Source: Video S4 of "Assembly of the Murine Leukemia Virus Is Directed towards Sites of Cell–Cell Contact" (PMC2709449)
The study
The authors use spinning disc confocal 4D imaging and single-particle tracking to follow individual particles of a model retrovirus, murine leukemia virus (MLV), in living cocultures of virus-producing and uninfected target cells.

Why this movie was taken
It is an additional example of a cell pair, filmed as for Video S3. A HEK293 cell producing MLV labelled with Gag-YFP (shown red; puncta are viral particles, diffuse signal is unassembled Gag) also expresses dynamin2-CFP (green). The rat XC target cell expresses the MLV receptor mCAT1-CFP (green). Both CFP markers share one colour; places where they are enriched were used to define the contact zone. Left panel: red channel only. Right panel: red and green merged. Z-stacks are merged into one image per time point. The clock reads h:min:s; frame interval and scale are not stated for this file. Imaging began about 1 h after coculture started. The last frame is an overlay of all frames, so its clock is not a real time. The match to Video S4 rests on caption and file order; the similar Video S3 is not fully excluded.

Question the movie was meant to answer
Where on the producer cell do new viral particles appear, and what do they do afterwards?

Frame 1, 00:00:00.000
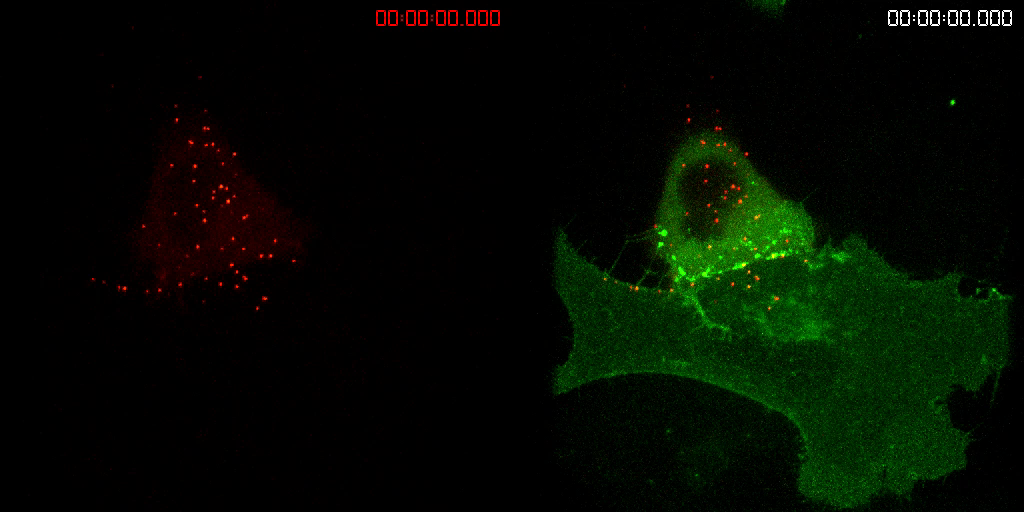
A virus-producing HEK293 cell is pressed against the flat, spread XC target cell, and the two already share an established contact. From other work, MLV Gag is made in the cytosol and gathers at the inner face of membranes, mainly the plasma membrane, where thousands of copies assemble into a bud. Viral Env on the producer and in the particle binds mCAT1 on the target, so it can both hold the cells together and let particles attach and enter.

The producer holds a diffuse pool of unassembled Gag-YFP, the raw material for new particles, and dynamin2-CFP fills its cytoplasm but spares the nucleus. CFP is concentrated in a patchy band where the cells meet; because both CFP markers share a channel, this marks the interface without telling receptor from dynamin. Thin processes also bridge the gap beside the main contact, and particles line the nearby target edge.

Particles are still scattered over the whole producer, including above or below the nucleus in this projection, with some at the interface and several over the target, probably already transferred. One frame cannot separate fresh assembly from older particles that moved in. The test is whether new puncta appear preferentially at the contact, and whether they then stay or cross.

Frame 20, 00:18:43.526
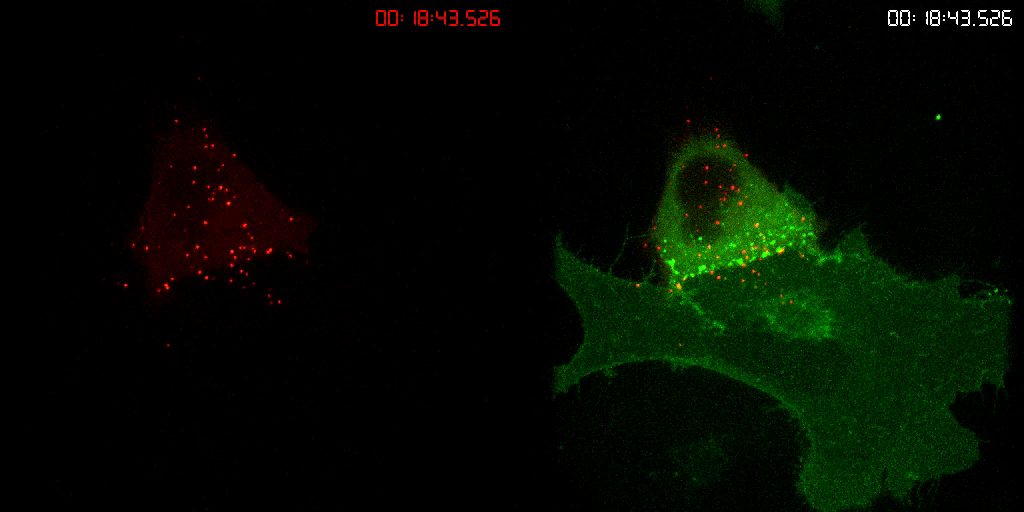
The producer is probably assembling new particles preferentially at its contact with the target. Over about 19 minutes Gag-YFP puncta increase by roughly a third along and just behind the CFP-rich interface, while the number over the nucleus and the rest of the producer stays near 30. I count six puncta that come up from the diffuse signal and brighten at or near the contact, against two elsewhere on the cell, although the contact zone is the smaller area. Particles over the nucleus keep their arrangement, so that older group is not draining into the contact. The diffuse Gag pool brightens slightly, so growing puncta have not depleted it. Numbers over the target also rise, so transfer may already have begun.

At the corner nearest the bridging processes a bright group builds up. Particles on the adjoining target edge become fewer; at least one slides along the edge into that corner, while others fade or leave view.

One small punctum appears over the target near this edge at about 4 min, moves deeper in several minutes and then shifts back and forth. It travels far faster than its neighbours. Such movement would fit an endosome on microtubules, but the projection cannot tell internalised from surface-bound virus.

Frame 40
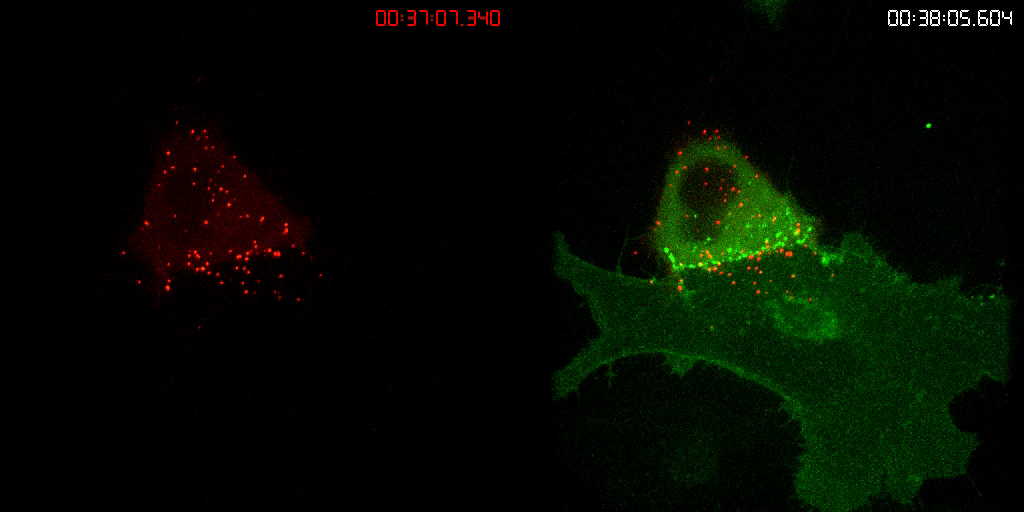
Virus is now passing from the contact onto the target cell while assembly at the contact continues. Gag-YFP particles over the target rise by about half, and several tracked puncta cross the CFP-rich line between about 33 and 40 min and spread toward the target's nucleus. Meanwhile seven more puncta brighten at or just behind the interface, against one elsewhere on the producer. One comes up from background to full brightness in about six minutes while barely moving, which fits assembly in place; in HIV-1 a bud takes about 8-9 min to fill (PMC2766258). Env binding to mCAT1 could hold released virus on the target, but the projection cannot separate surface-bound from internalised particles, or exclude a thin producer flap over the target.

Many older puncta over the producer's nucleus keep their arrangement. A few also appear at the free margins, so the bias toward the contact is not absolute. The diffuse Gag pool grows a little brighter.

The CFP band narrows, and a branched CFP-rich process that lay over the target from the bridging-process corner shortens back to that corner, so the junction is being remodelled. The small mobile punctum deep over the target jumps closer to the contact at about 23-27 min and then lingers there.

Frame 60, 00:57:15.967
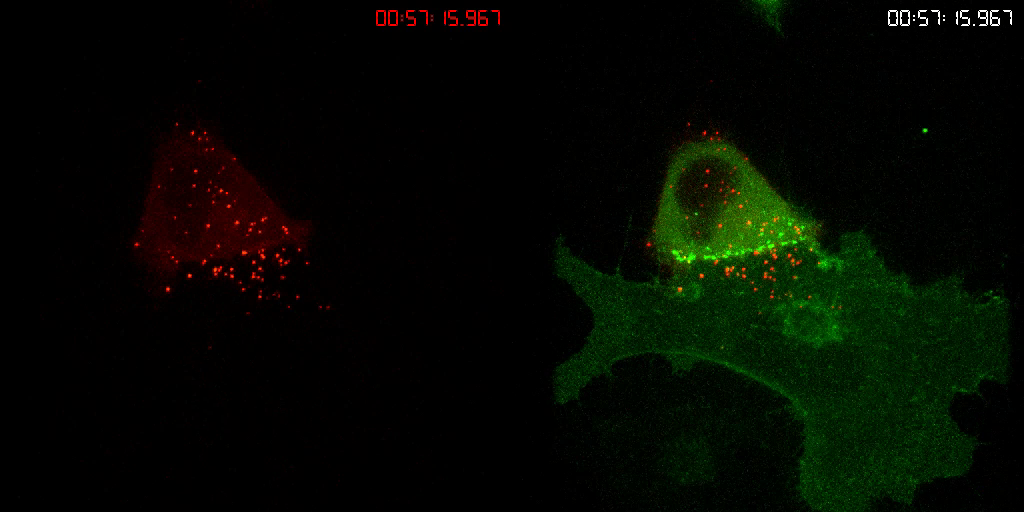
The target cell now carries virus away from the contact while the producer keeps assembling more. Many Gag-YFP particles that lay on the CFP-rich line at 37 min sit clear of it by about 47-50 min, leaving a gap, and some approach the target's nucleus. Their paths run nearly parallel. In other work MLV bound to mCAT1 is pulled along by retrograde actin flow (PMC2777510), and that would fit here, though endocytosis is also possible. The target's nucleus shifts the same way but less than half as far. Part of the gap comes from the line itself, which straightens as its end beside the bridging processes pulls back toward the producer.

Behind the line, puncta accumulate mainly in the half of the contact away from the bridging processes. Five more brighten at or near the interface and none clearly elsewhere; one near mid-contact grows about sevenfold in roughly ten minutes without moving. A few on the free margin beside the bridging processes shift or go out of view, and many over the nucleus stay put.

The bright group at the bridging-process corner splits: one particle leaves onto the target and another stays. A further particle slides along the target's edge and reaches the one that stayed at about 54 min. The small deep punctum creeps farther from the junction.

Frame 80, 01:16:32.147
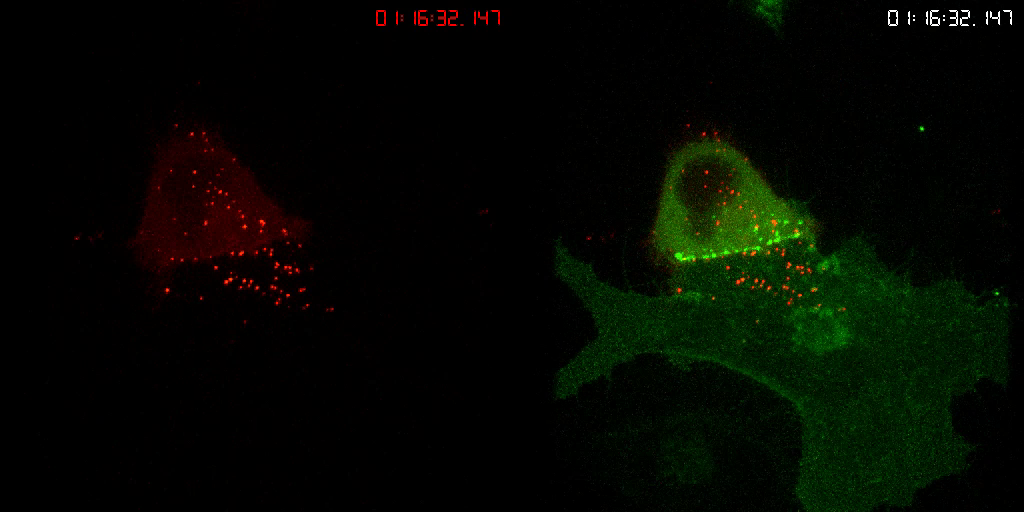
The target cell continues to carry virus inward while fewer new particles grow at the junction. The crowd of Gag-YFP particles drifts slowly away from the CFP-rich line, opening a wider gap. The target's nucleus shifts a similar distance the same way, although the cell's far edge barely moves. This points to slow flow of the target's cortex or contents rather than each particle travelling alone, with virus either held on mCAT1 or already internalised.

At the bridging-process corner two neighbouring particles part. The bright one stays fixed, while a small one separates at about 60 min and moves straight toward the target's nucleus at about twice the crowd's pace. The flow is therefore not uniform, and attachment probably decides which particles join it.

Behind the crowd, small puncta form a row along the CFP line, including its end beside the bridging processes, where some hold their position. They are probably real particles waiting at the junction: a brighter CFP-only speck in the medium gives no Gag signal, which argues against bleed-through. Only two or three puncta near the contact are seen brightening, all in the first few minutes. The junction becomes thinner and straighter. Many puncta over the producer's nucleus persist, while one on its free side margin disappears, its fate unknown.

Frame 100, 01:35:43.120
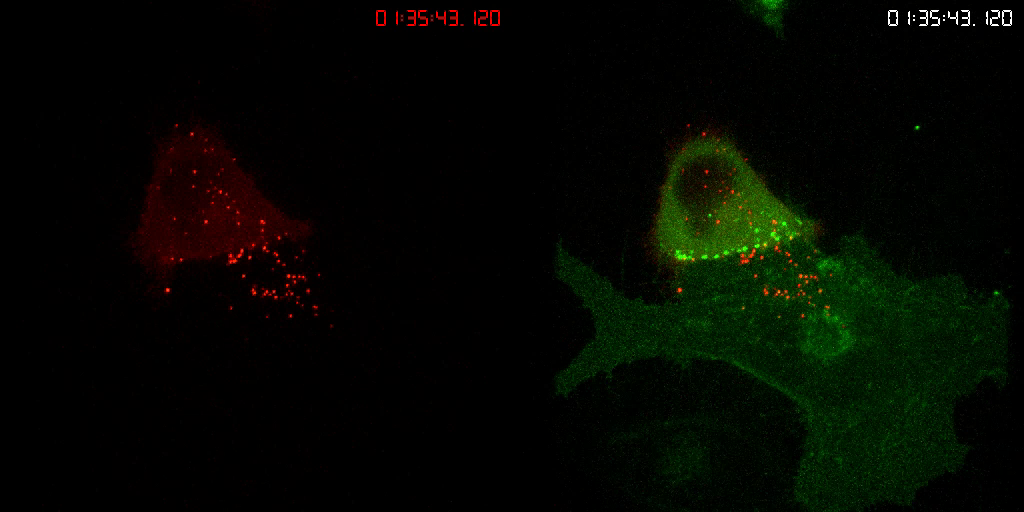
The target cell keeps drawing its virus-laden region inward. The main crowd of Gag-YFP particles advances slowly and roughly as a group along the contact and toward the nucleus, which shifts the same way but by less. Nuclear displacement alone therefore does not fully explain the drift; cortical flow with virus held on mCAT1, or transport of internalised virus, remains possible. The small particle that left the bridging-process corner continues toward the nucleus on its own straight path, while its bright former neighbour near the target's edge still does not move.

A tight group of particles is present just below the middle of the junction in this frame and was absent one minute earlier. That is too abrupt for new assembly. Loose clumps come and go in the medium, so this may be one drifting past or landing, imaged several times as it moved through the stack.

The CFP line becomes more clearly beaded, perhaps as receptor or dynamin gathers into discrete adhesive or endocytic patches. Faint puncta along its middle dim, but two at its end beside the bridging processes keep their place and most of their brightness, so particles are probably still held there. No punctum is clearly seen growing at the contact, while many over the producer's nucleus remain in place.

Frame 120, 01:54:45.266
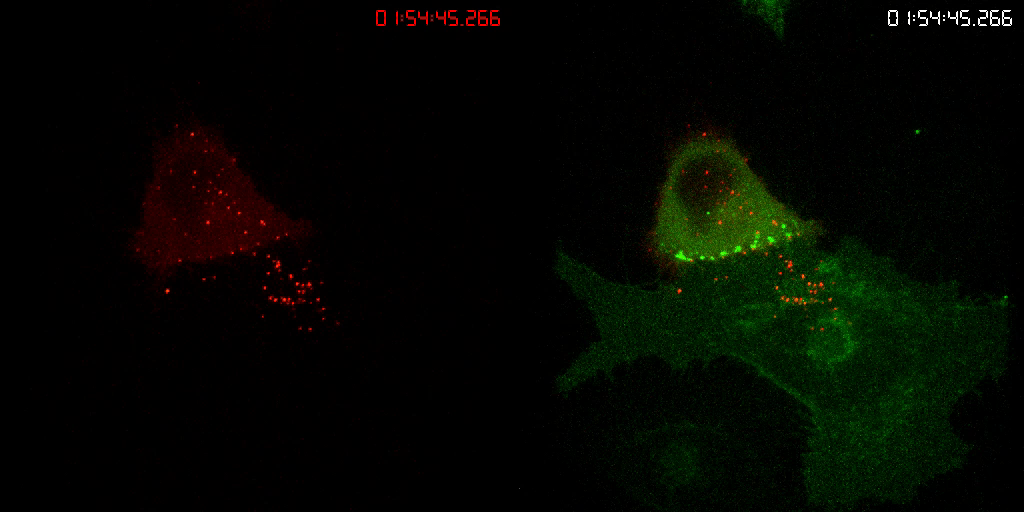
The target cell keeps drawing its Gag-YFP particles inward faster than the junction visibly replaces them. The main crowd shifts slowly, roughly as a group, and its leading particles now reach the edge of the target's nucleus in projection. The nucleus moves the same way but about half as far, so whole-cell shift is again not enough; cortical flow or transport of internalised virus remains possible. The bright particle near the target's edge stays put.

The junction releases particles it had held for a long time. At its end beside the bridging processes two puncta peel off the CFP line, at about 104 and 108 min, and move onto the target, while a third stays. At least one had sat on the line for more than half an hour, so leaving, rather than assembly, was its slow step. Detachment from the producer, or capture by the target's flow, could set that delay.

At the opposite corner puncta thin out, although diffuse Gag and many puncta over the nucleus persist. No punctum is clearly seen growing at the contact.

The tight group near mid-junction is gone by the next minute, and similar clumps appear only briefly over the target's far body, supporting drifting debris or virus aggregates. The CFP beads stay about as numerous, but the line between them dims, leaving them more separate.

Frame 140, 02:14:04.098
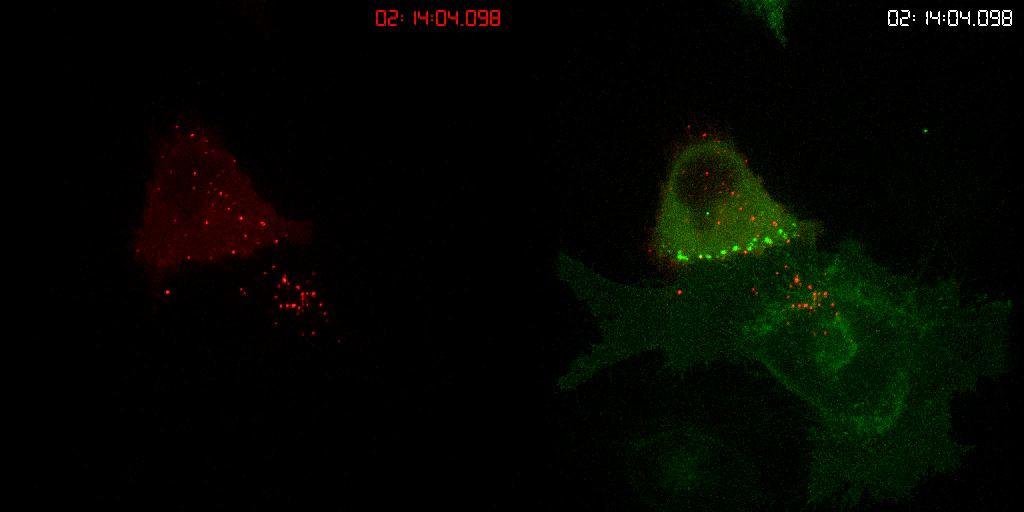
The target cell is gathering its virus-laden region into a tighter perinuclear crowd, while the contact supplies few new particles. The pair of Gag-YFP puncta that peeled off the junction travels steadily toward the crowd and gains on it, covering perhaps three times its distance. The main crowd advances only slightly and packs more closely beside the nucleus. This convergence fits inward flow of cortex carrying mCAT1-bound virus, slowing near the nucleus, but endosomes moving along microtubules would look similar. The bright particle near the target's edge still does not move.

Over the same minutes CFP-rich ridges build up around the nucleus, one curving round its far side and one on the side facing the contact, where the crowd slows. Much of the thin outer sheet stays spread. The target is probably thickening its central body or forming dorsal membrane ruffles, and the inner ridge may mark where surface flow ends.

The producer retains its diffuse Gag, beaded junction and many puncta over its nucleus. No new crowd forms at the contact and no punctum is clearly seen growing there, which supports slower assembly, although dimming of the label makes weak buds harder to see.

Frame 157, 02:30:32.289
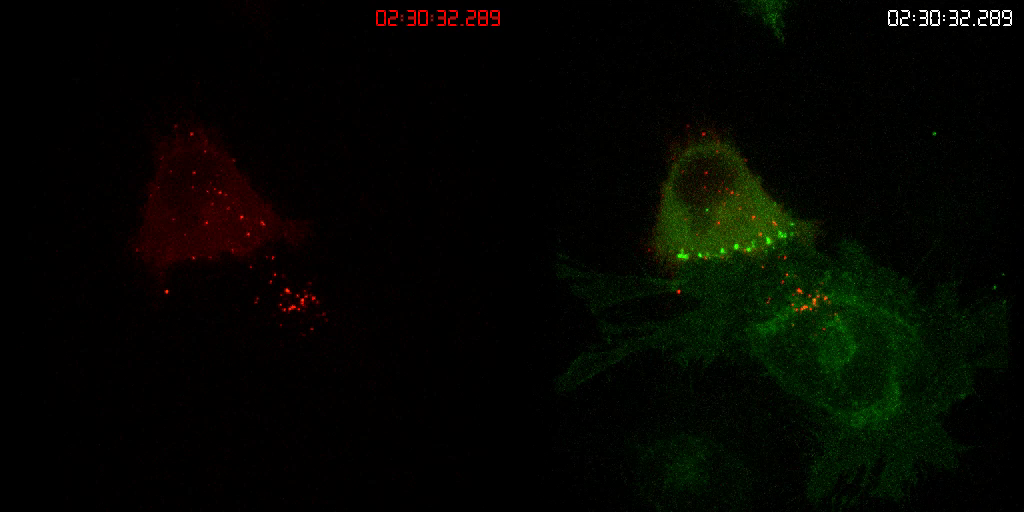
The target cell is now pulling in parts of its spread sheet, while the virus already gathered beside its nucleus stays there and packs slightly closer. The crowd now lies along the CFP-rich ridge on the contact side of the nucleus and barely advances, so this border of the thick cell body is probably where inward transport ends or slows.

A slit opens in the thin lamella on the side away from the crowd and widens over about ten minutes, leaving separate strips. The cell's far margin also draws back, becoming ragged and streaked, probably with retraction fibres. Actomyosin tension or loss of adhesion could cause this; phototoxicity after hours of imaging is also possible.

The bright isolated Gag-YFP particle stays fixed at the slit's rim as the sheet opens beside it. It is therefore probably held by the substrate or an anchored strip, which would explain why it never joined the flow.

Near the contact corner above the crowd, two puncta leave the CFP line and move slowly onto the target, and a sparse trail links that corner to the crowd. The pair from the junction's other end also edges inward. Transfer therefore continues at a low rate, while the CFP patches and many puncta over the producer's nucleus persist.

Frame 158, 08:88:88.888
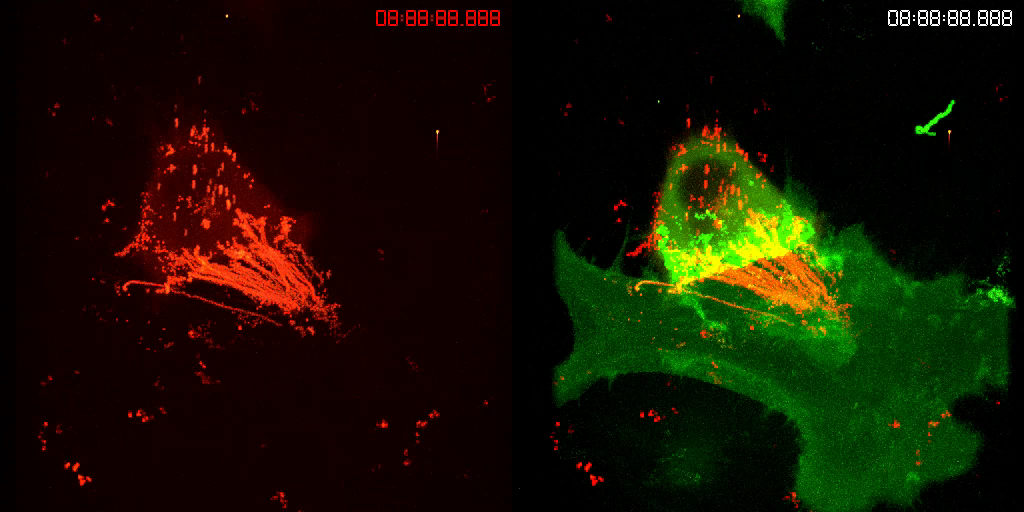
Over the whole recording, the producer supplied virus mainly through its contact and the target carried it inward. This last image sums all frames, so it shows paths without order. Gag-YFP tracks cross the CFP-rich interface and run nearly parallel over the target, converging beside its nucleus. That supports shared inward transport of virus, by cortical flow or a common cytoskeletal route; it cannot show whether particles had been internalised.

Away from the contact, particles over the producer's nucleus leave only short marks, mostly elongated the same way. The fixed particle at the target's edge made a similar small shift, so these marks fit slight common drift rather than travel to the junction. Just behind the interface, longer branching tracks lead back into the producer. Some of these belong to puncta that first grew a short way behind the line and crossed later, so short-range movement into the contact added to assembly on the line itself.

The CFP-rich zone is broad because it sums shifting patches, so overlap with Gag here need not be simultaneous.

The hooked track ends at the isolated bright particle, which itself hardly moved. It was left by the particle that slid along the target's edge to that site, and the long straight track beyond it by the small particle that later set out for the nucleus; these may be one particle that paused. Scattered clusters in the medium lack comparable tracks, supporting transient debris.

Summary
The HEK293 producer makes Gag-YFP, which assembles into particles at membranes; from other work, Env on MLV binds mCAT1 on the target. At 0 min the cells already touch, and particles are scattered over the producer, with some at the contact and on the target. From about 7 to 61 min puncta brighten mainly at and just behind the CFP-rich interface. By 37 min many lie on the target side. From about 47 min a crowd separates from the junction and drifts toward the target's nucleus, for most of the time farther than the nucleus itself shifts. Particles over the target rise from about 11 to a plateau just above 40 by about 70 min. After about 61 min no punctum is clearly seen growing at the contact, yet particles held there still leave: two peel off at about 104 and 108 min, and two more near the end. By 134 min the crowd is packed beside the nucleus against a CFP-rich ridge, and the target's sheet later splits and retracts. The CFP line becomes separate beads. Particles over the producer's nucleus barely travel, and diffuse Gag brightens by about half in the first hour and then holds.

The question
Largely answered. New particles appear mainly at the contact: about 20 puncta brighten within or just behind it, against three on the rest of the producer, although the contact zone is little over a third of the area. Several grow in 6 to 10 min while barely moving, which supports assembly in place; some start a short way behind the line and cross later. They then move onto the target on nearly parallel paths and converge beside its nucleus. Some stay at the junction for over half an hour before leaving. The projection cannot separate surface-bound from internalised virus, or identify the moment of release, and crowding may hide or mimic some births.

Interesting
1. Visible assembly at the contact stops after about 61 min although diffuse Gag has risen and stays high. CFP bleed-through does not explain this, since CFP dims meanwhile and a bright CFP-only speck gives no Gag signal. Assembly may be limited by contact sites, Env or receptor rather than by Gag supply. The few births elsewhere also decline and labelled particles fade, so missed weak buds are possible; moderate to low confidence. The pair in Video S3 likewise shows diffuse signal rising while target-side particles fall. Test: measure Gag intensity and budding rate by TIRF, then bring in a fresh target cell.

2. Virus on the target moves as a converging group, partly independent of nuclear movement, and stops at a CFP-rich ridge. MLV on mCAT1 is known to ride retrograde actin flow (PMC2777510); microtubule transport of endosomes is the alternative. Movement is certain, mechanism is not. One bright particle at the target's edge stays fixed while its neighbour leaves, so attachment may decide which particles join. Test: inhibit myosin II, actin or microtubules separately, with a pH-sensitive virus label to detect uptake.

3. Some particles wait at the junction far longer than they take to grow. Scission, tethering by Env and mCAT1, or capture by the target's flow could set the delay. The wait is clear for few particles; its cause is a guess. Test: label ESCRT recruitment and receptor in separate channels and time each departure.

